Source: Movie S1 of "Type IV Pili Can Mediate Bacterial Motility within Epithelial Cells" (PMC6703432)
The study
The authors infect cultured human epithelial cells with the bacterium Pseudomonas aeruginosa, wild type or mutants in type IV pili, twitching motility or the flagellum, and use live imaging to study the bacteria inside the host cells.

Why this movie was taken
It shows the wild-type strain, PAO1, in human corneal epithelial cells (telomerase-immortalized line, hTCEpi). It is a single panel combining wide-field DIC (grey) with fluorescence. The bacteria carry a plasmid (pJNE05) that reports type III secretion system expression with GFP (green); the authors use it as a marker for intracellular bacteria. A faint blue signal is also visible; the caption does not say what it is. Amikacin, added at 3 h to kill extracellular bacteria, stays in the medium. Magnification ×40, one frame every 15 min; the printed clock (hours:minutes after inoculation) runs from 04:00 to 09:45. Scale bar 20 µm.

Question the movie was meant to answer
Where are the GFP-expressing bacteria in the host cells, and how do their number and distribution compare from frame to frame?

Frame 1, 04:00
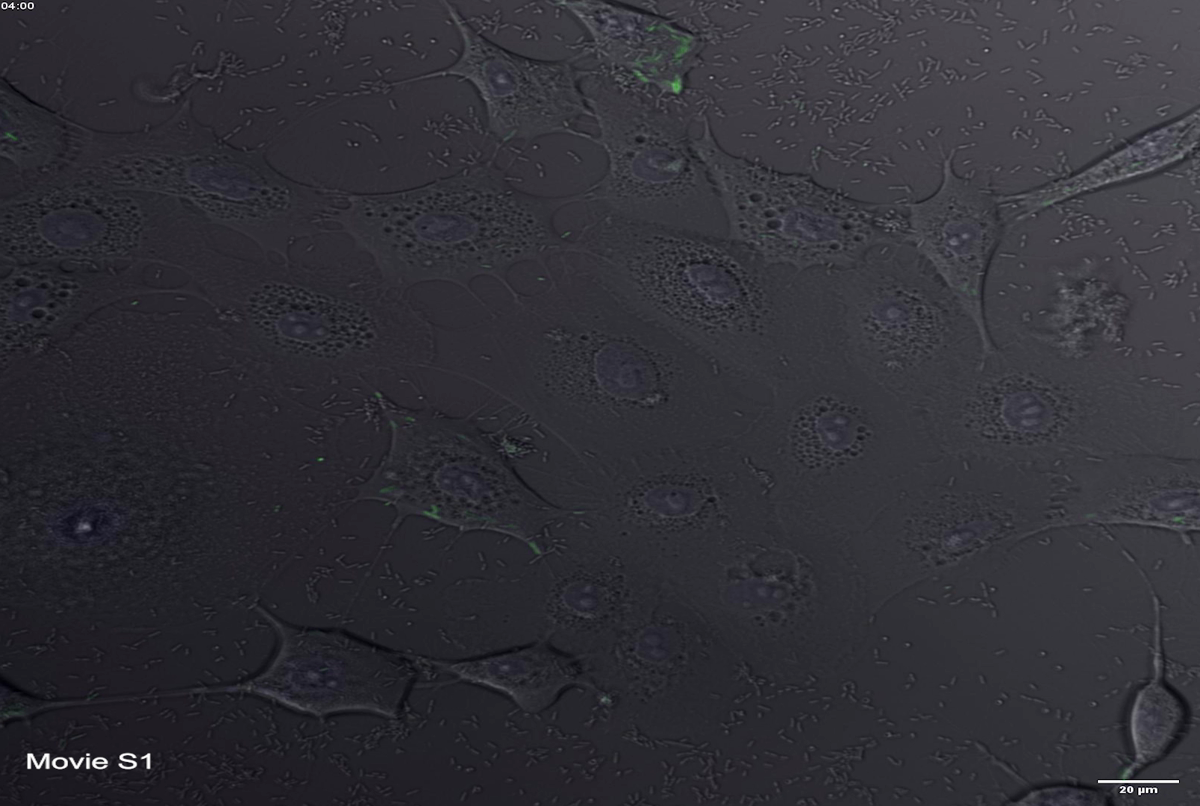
The cultured corneal epithelial cells are hosting a *P. aeruginosa* infection in its early intracellular phase, four hours after inoculation and one hour into amikacin. Amikacin enters mammalian cells poorly, so it should kill bacteria outside while sparing most of those inside. In other work, host contact and low calcium switch on the type III secretion system, a needle that injects effectors such as ExoS. These effectors disrupt host actin and vesicle trafficking and help the bacteria survive and replicate inside cells. GFP therefore reports bacteria that have turned this system on, and the movie can test whether they stay where they entered, multiply or spread through the cytoplasm.

Infection is uneven so far. A cell at the upper edge holds the densest GFP patch, and a stellate cell left of centre carries separate short rods and small clusters, mostly near its margins. A few other cells have isolated rods, while most show none. Many GFP-negative rods lie on the open substrate, probably extracellular and killed or dying, although DIC cannot show viability. Most host cells remain spread and attached, with intact nuclei (the faint second signal is probably a DNA dye) ringed by round vesicles or droplets whose identity is unknown. A few are narrow or partly retracted.

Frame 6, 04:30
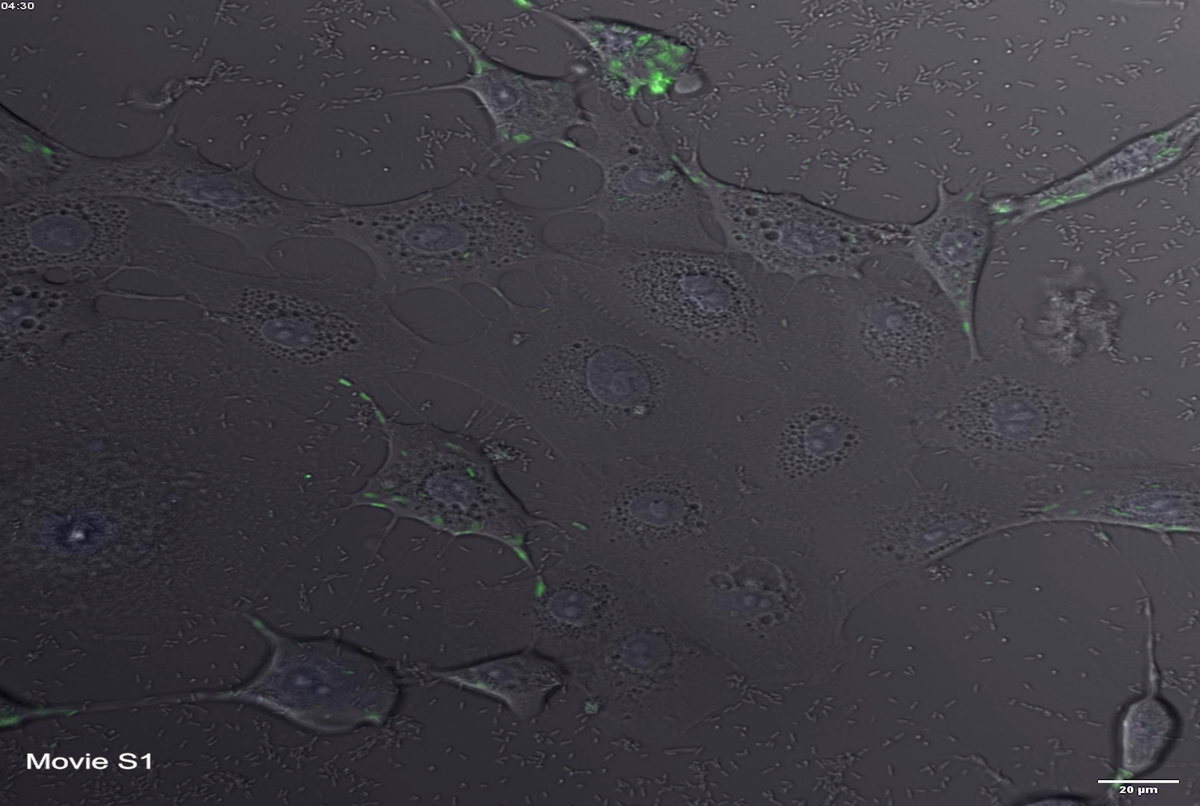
More intracellular bacteria now express the type III secretion reporter, and they are scattered through their hosts rather than confined to one spot. The upper-edge cell's patch has brightened and spread through much of its body. Neighbours that showed little or no GFP now carry separate rods, including the adjacent cell, the triangular cell's tail and the elongated cell at the right. So many hosts gaining signal within 30 minutes suggests newly induced or maturing GFP in bacteria already inside, plus some division; replication alone would probably be too slow. Substrate rods remain largely GFP-negative.

In the stellate cell, rods line up along its thin processes, well away from the nucleus. They may have twitched there or been carried by the host; 15-minute sampling cannot tell.

The upper-edge cell formed a rounded bleb by 04:15 that persists, a sign of membrane detaching from cortical actin. ExoS drives such blebbing in other work, but no GFP rods are visible inside this one. Most flat, vesicle-rich cells remain GFP-negative and spread.

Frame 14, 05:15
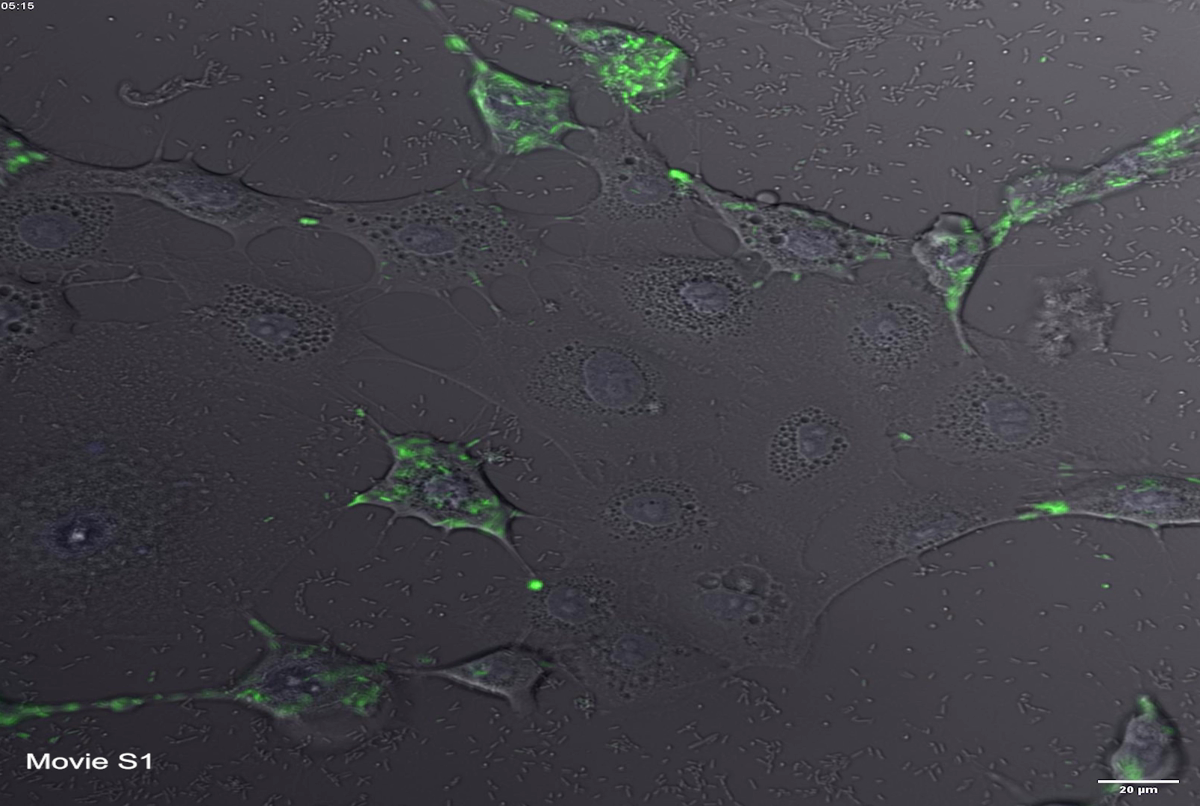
Intracellular bacteria are now filling whole host cells while their GFP-negative neighbours stay quiet, so infection is intensifying host by host. The cell beside the upper-edge cell goes from a few marginal rods to rods throughout its body, and the stellate cell's rods now crowd around its nucleus as well as its margins. Such dispersed rods fit bacteria loose in the cytoplasm better than one tight vacuole, although no membrane marker confirms this. The GFP-bright area in these two cells grows roughly seven- to tenfold in 45 minutes, which one or two divisions cannot supply, so much of the rise is probably reporter brightening.

Infected hosts are also detaching membrane and losing their spread shape. The upper-edge cell's blebs, two by 04:45, give way by 05:00 to one broad dome with rods packed against its inner side. The elongated cell at the upper right swells at its base, with GFP rods in or against that bleb by 05:00. The cell at the lower left raises a large bleb at 04:45 that stays mostly free of rods. The triangular cell has rounded up by 05:00, and the sparsely infected lower-right cell has lost its long process by 05:15. ExoS-driven loss of cortical actin and adhesion is plausible.

Vesicle-rich cells remain spread, with only sparse, dim rods in some. Substrate rods stay almost entirely GFP-negative.

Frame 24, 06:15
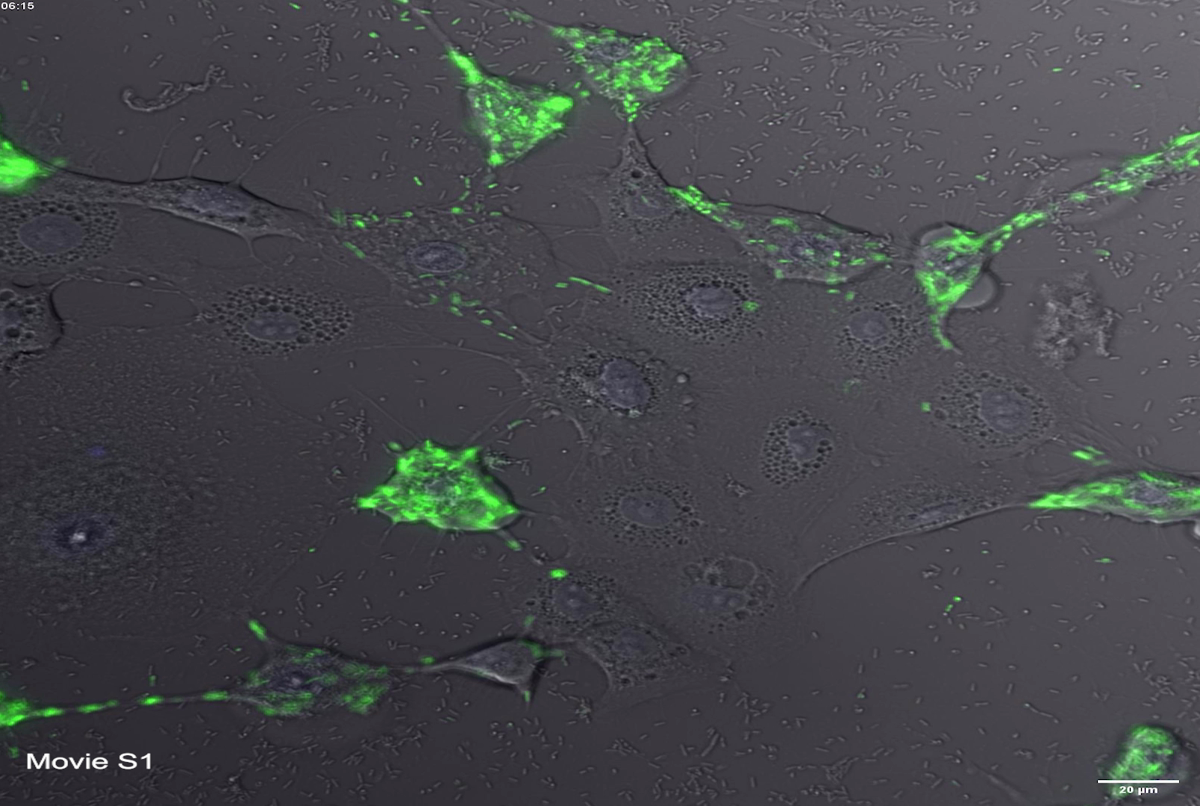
Intracellular bacteria are now packing their established hosts almost completely. In the stellate cell and the upper-edge cell's neighbour, rods merge into near-continuous GFP by 06:15. The GFP-bright area grows about fourfold in the stellate cell and sixfold in the host at the right edge, but only about a third in the upper-edge cell, which filled first. An hour allows further replication, though reporter build-up also raises the signal. Rods still occupy whole cell bodies and processes, which fits cytoplasmic spread.

Host damage does not simply track this load. Between 05:30 and 05:45 the vesicle-rich cell below that neighbour abruptly loses its clear vesicles and turns thin and granular, with dim rods scattered through it. Its membrane has probably failed, though nothing here reports permeability. Rods along its margins and just beyond brighten afterwards, so some bacteria there still express the reporter. By 06:15 a central cell with only a faint GFP focus beside its nucleus has retracted, and its nucleus has begun to shrink. Bystander injury or GFP-negative bacteria are possible.

The triangular cell forms a large bleb, without rods, by 06:00 and a second starts above it by 06:15, while the small blebs on the cell to its left disappear. The upper-right elongated cell's bleb widens into a pale balloon astride the cell.

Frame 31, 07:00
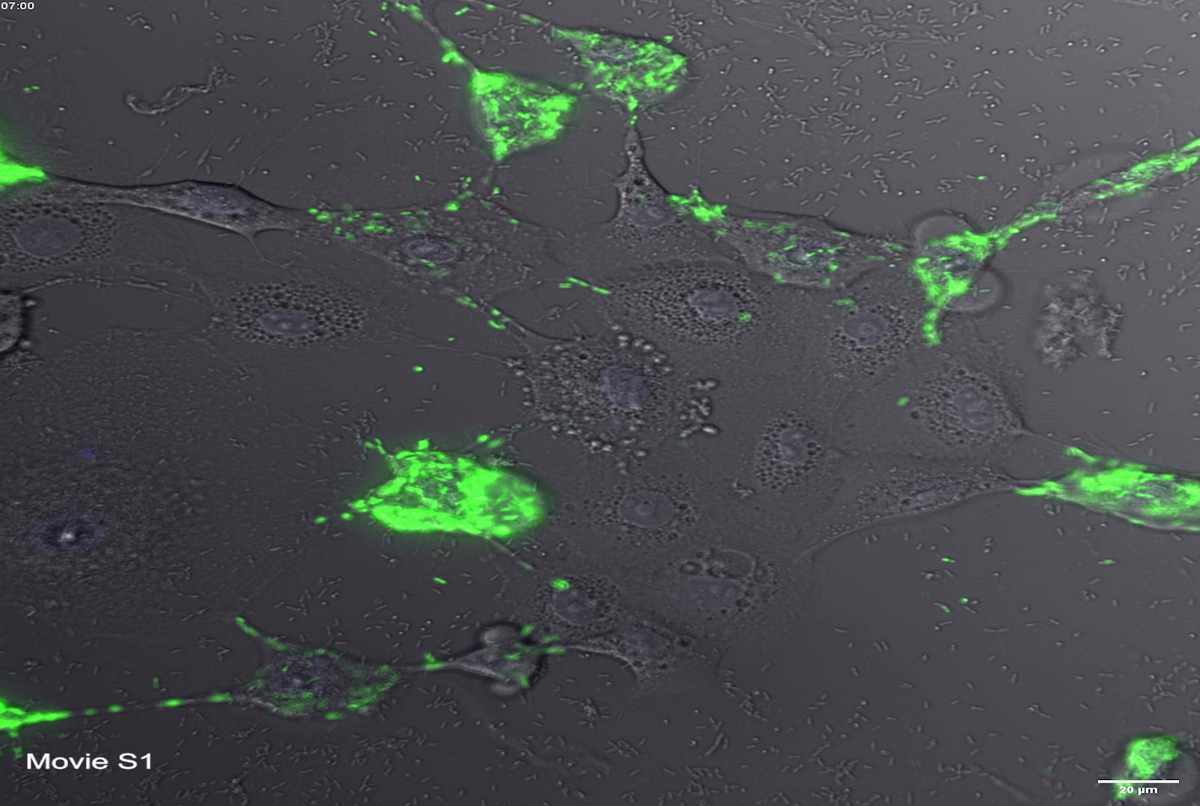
The stellate cell's bacteria keep accumulating until they press into a swelling of the host membrane. Its GFP-bright area rises by about 60% in this interval, while the two upper hosts rise by less than a tenth and are near a plateau. A smooth bulge forms on the side facing the central cells by 06:30, shows mostly diffuse GFP with few distinct rods at 06:45, then is bright and crowded at 07:00. Bacteria probably moved into it as it formed, although replication and out-of-focus glare also add signal. The triangular cell's two blebs differ: the upper one enlarges, yet neither holds bright rods. Rods along the stellate cell's opposite margin may be in thin processes or escaping.

Blebbing also spreads to lightly infected hosts. The retracted central cell, with only one to three small GFP rods at its margins, sprouts many small blebs by 06:30 that persist, suggesting actomyosin contraction and cortical detachment, perhaps from injected effectors or a death programme. The small lower cell with few rods blebs from 06:45.

GFP in and around the thin, granular cell rises until 06:45 and then levels off, while rods in its body stay sparse and dim and a chain beside it barely moves. Growth may have stopped there. Amikacin entry is one explanation, but in other work bacteria exposed to it lyse and lose GFP soon afterwards (PMC5930308), so these persisting rods do not prove it.

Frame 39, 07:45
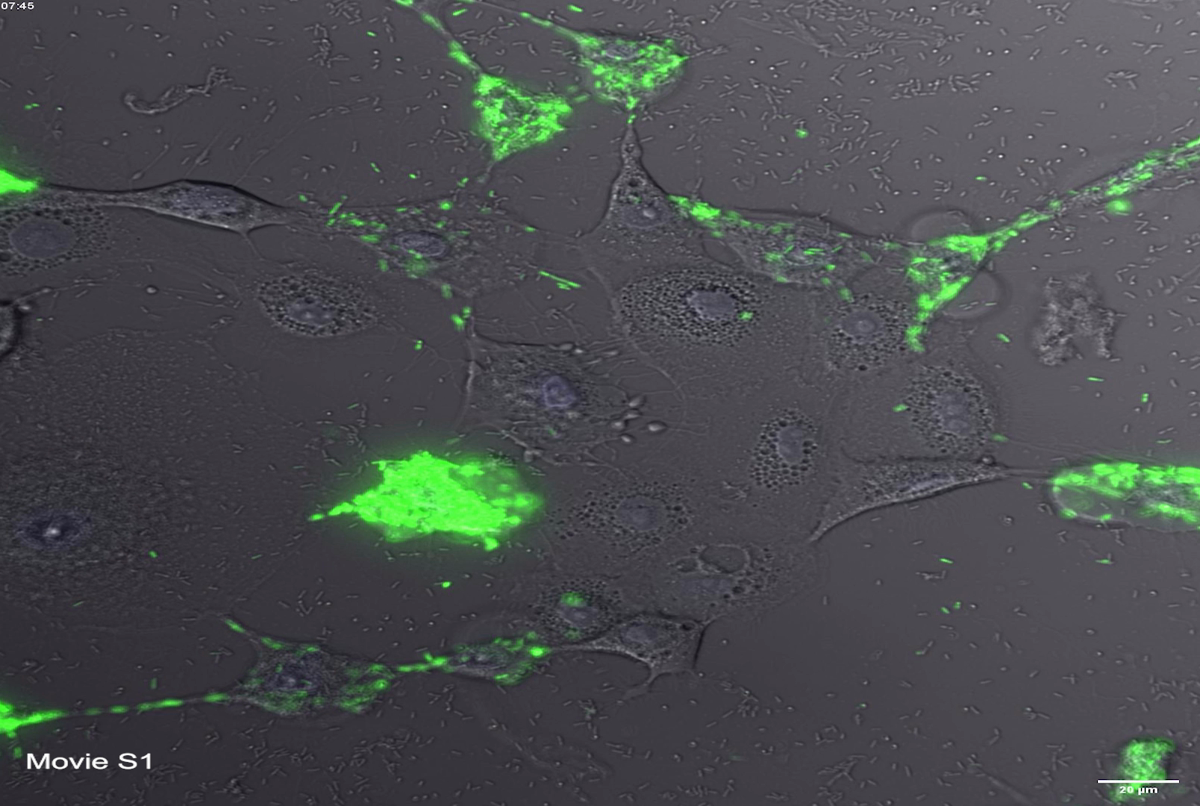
Bacteria keep filling the stellate cell, and the boundary between its packed body and its membrane bulge becomes distinct. GFP closes over the last dim area of the body by 07:45. The bulge keeps its smooth outline and reach, but its contents change: crowded with rods at 07:15, it is hazier with fewer separate clumps by 07:30–07:45. Rods have probably been drawn back into the body or have moved out of focus within the bulge. The GFP-bright area in the two upper hosts has stopped rising.

The retracted central cell loses most of its blebs and vesicles between 07:15 and 07:30, leaving a flat, granular body with a sharply outlined nucleus, now less than half its 06:00 area. Membrane failure is likelier than recovery. The small lower cell's bleb flattens too, but its rods multiply or brighten, and its almost GFP-free neighbour pulls in its edge.

The host at the right edge pulls in its tip, and rods outline a clear, rounded space there. A few GFP-positive rods on the nearby substrate barely move. They may have escaped from hosts.

One vesicle-rich lower cell carries a GFP focus beside its nucleus that broadens. This is the bright bead that ended the stellate cell's process and came to lie by that nucleus by 07:00; the process is gone at 07:45. Delivery into the neighbour is possible, but it may only lie on top. Most other vesicle-rich cells stay nearly GFP-free.

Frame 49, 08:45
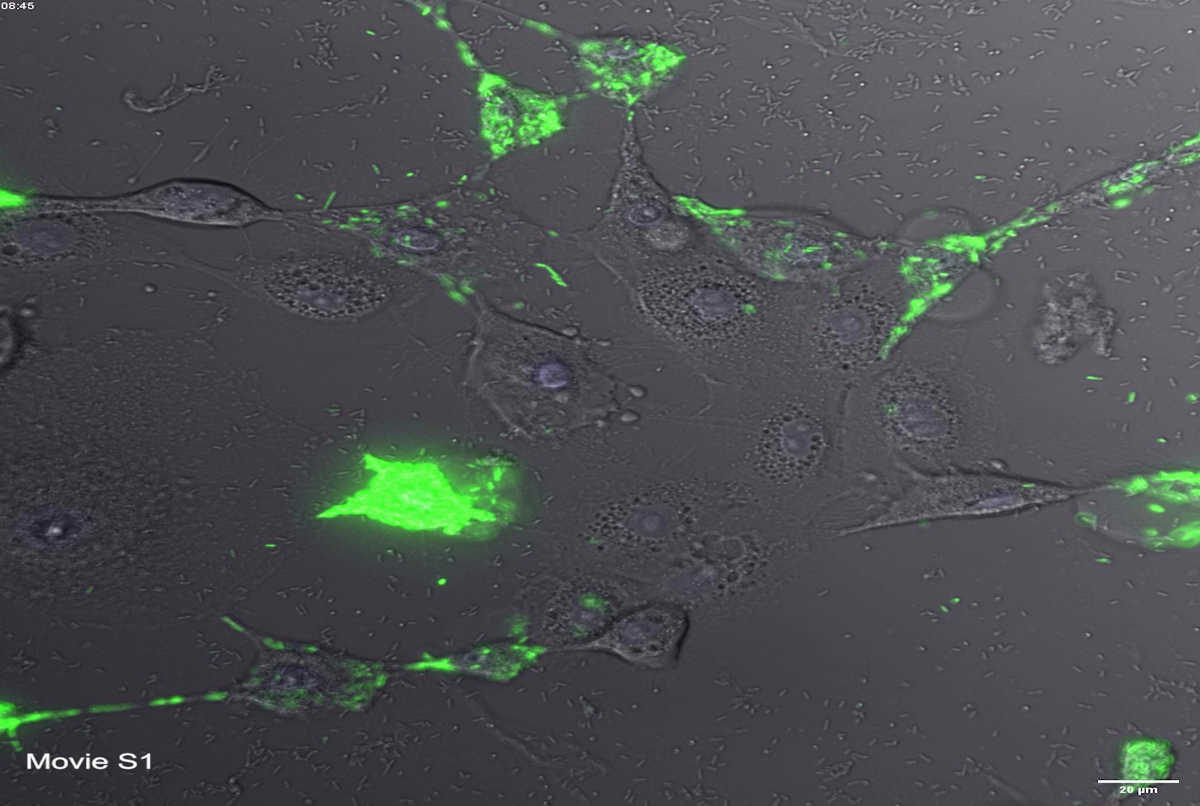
Bacteria are now spreading within membrane swellings as their hosts deteriorate. In the host at the right edge, the clear space widens by 08:15 until that end is balloon-like, and rods once lining its edge lie scattered across it, rearranged in every frame. The stellate cell's bacteria stay densely packed in its body, while separate rods inside its persisting bulge also change places. Such rearrangement suggests motile bacteria in fluid-filled blebs; in other work P. aeruginosa swims with its flagellum in blebs and twitches with its pili in the cytoplasm (PMC9765609). Host flow or focus could contribute at 15-minute sampling.

Load no longer rises everywhere. The GFP-bright area falls by about 15–20% in the two upper hosts and the triangular cell, yet grows by more than half in the small lower cell, so a uniform loss of signal such as bleaching cannot explain the whole pattern. Slower expression, bacterial loss or focus could.

The central cell's nucleus becomes more compact by 08:15, supporting death. Sparse rods in the thin, granular cell scarcely change, and the chain beside it bends by 08:00 and then stays put, which fits halted growth. The cell to the left of the triangular one lifts into a smooth dome. A round, granular GFP-negative body appears beside a pointed cell's nucleus only at 08:45; it may be a vacuole or overlying bleb. Most vesicle-rich cells remain spread and nearly GFP-free.

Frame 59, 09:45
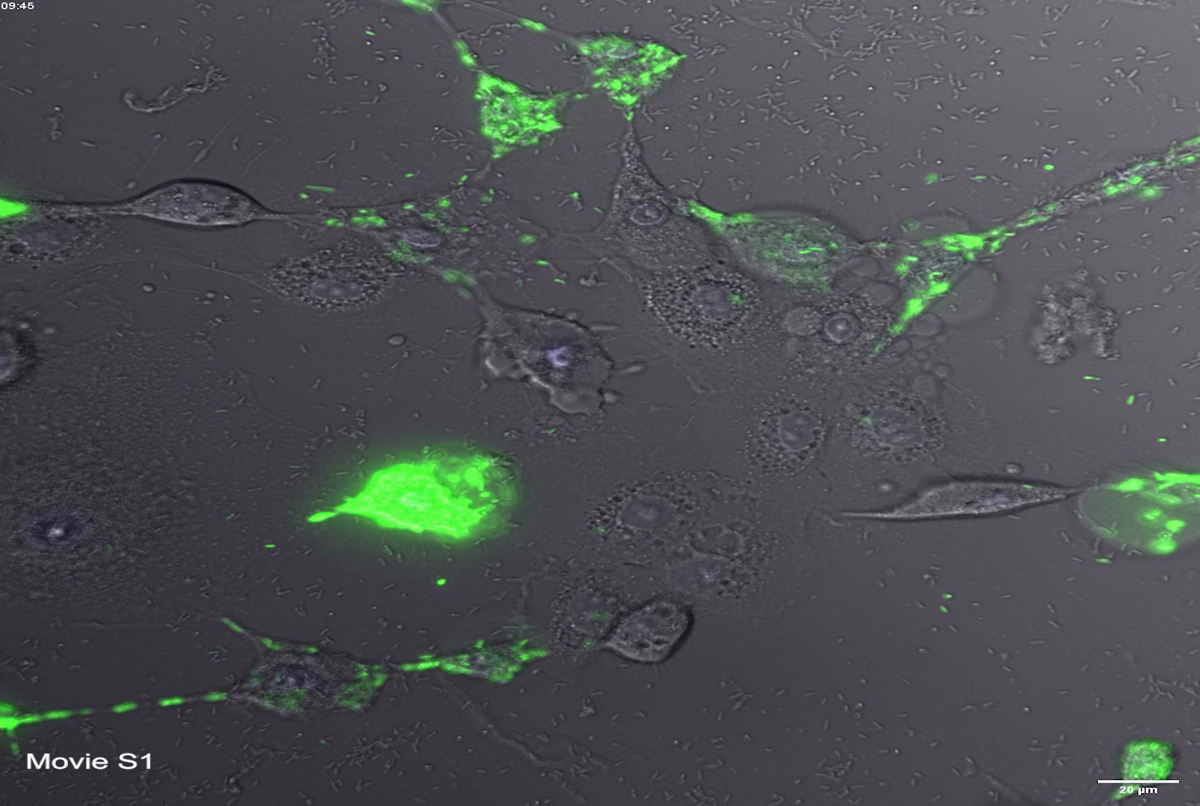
Bacterial growth seems to be giving way to redistribution and host collapse. Bacteria keep changing places in the stellate cell's bulge, which draws in somewhat but by 09:45 holds bright clumps, so they probably still mix between body and bleb. The right-edge balloon gains a diffuse GFP haze between bright clumps. The swelling cell left of the triangular one does so too, building from 09:00–09:15 as its separate rods become hard to distinguish; out-of-focus rods or GFP leaking from lysed bacteria could explain this. The triangular cell's upper bleb, previously without bright rods, now shows a few GFP rods and out-of-focus rings in or over it. The GFP-bright area in the two upper hosts slips by a further 5% or so, while those hosts keep their outlines.

Between 09:30 and 09:45 the vesicle-rich cell below the triangular cell loses its vesicles and blebs around a smaller, sharply outlined nucleus. It carries almost no GFP, again separating host death from visible load. The central cell's margin folds inward, probably detaching as a corpse.

The pointed cell's granular body widens, flattens and merges with its outline, favouring a bleb over a vacuole. The lower cell's main GFP focus dims abruptly by 09:00, while a smaller one persists at its edge; the bacteria may have died, lost expression or left the focal plane.

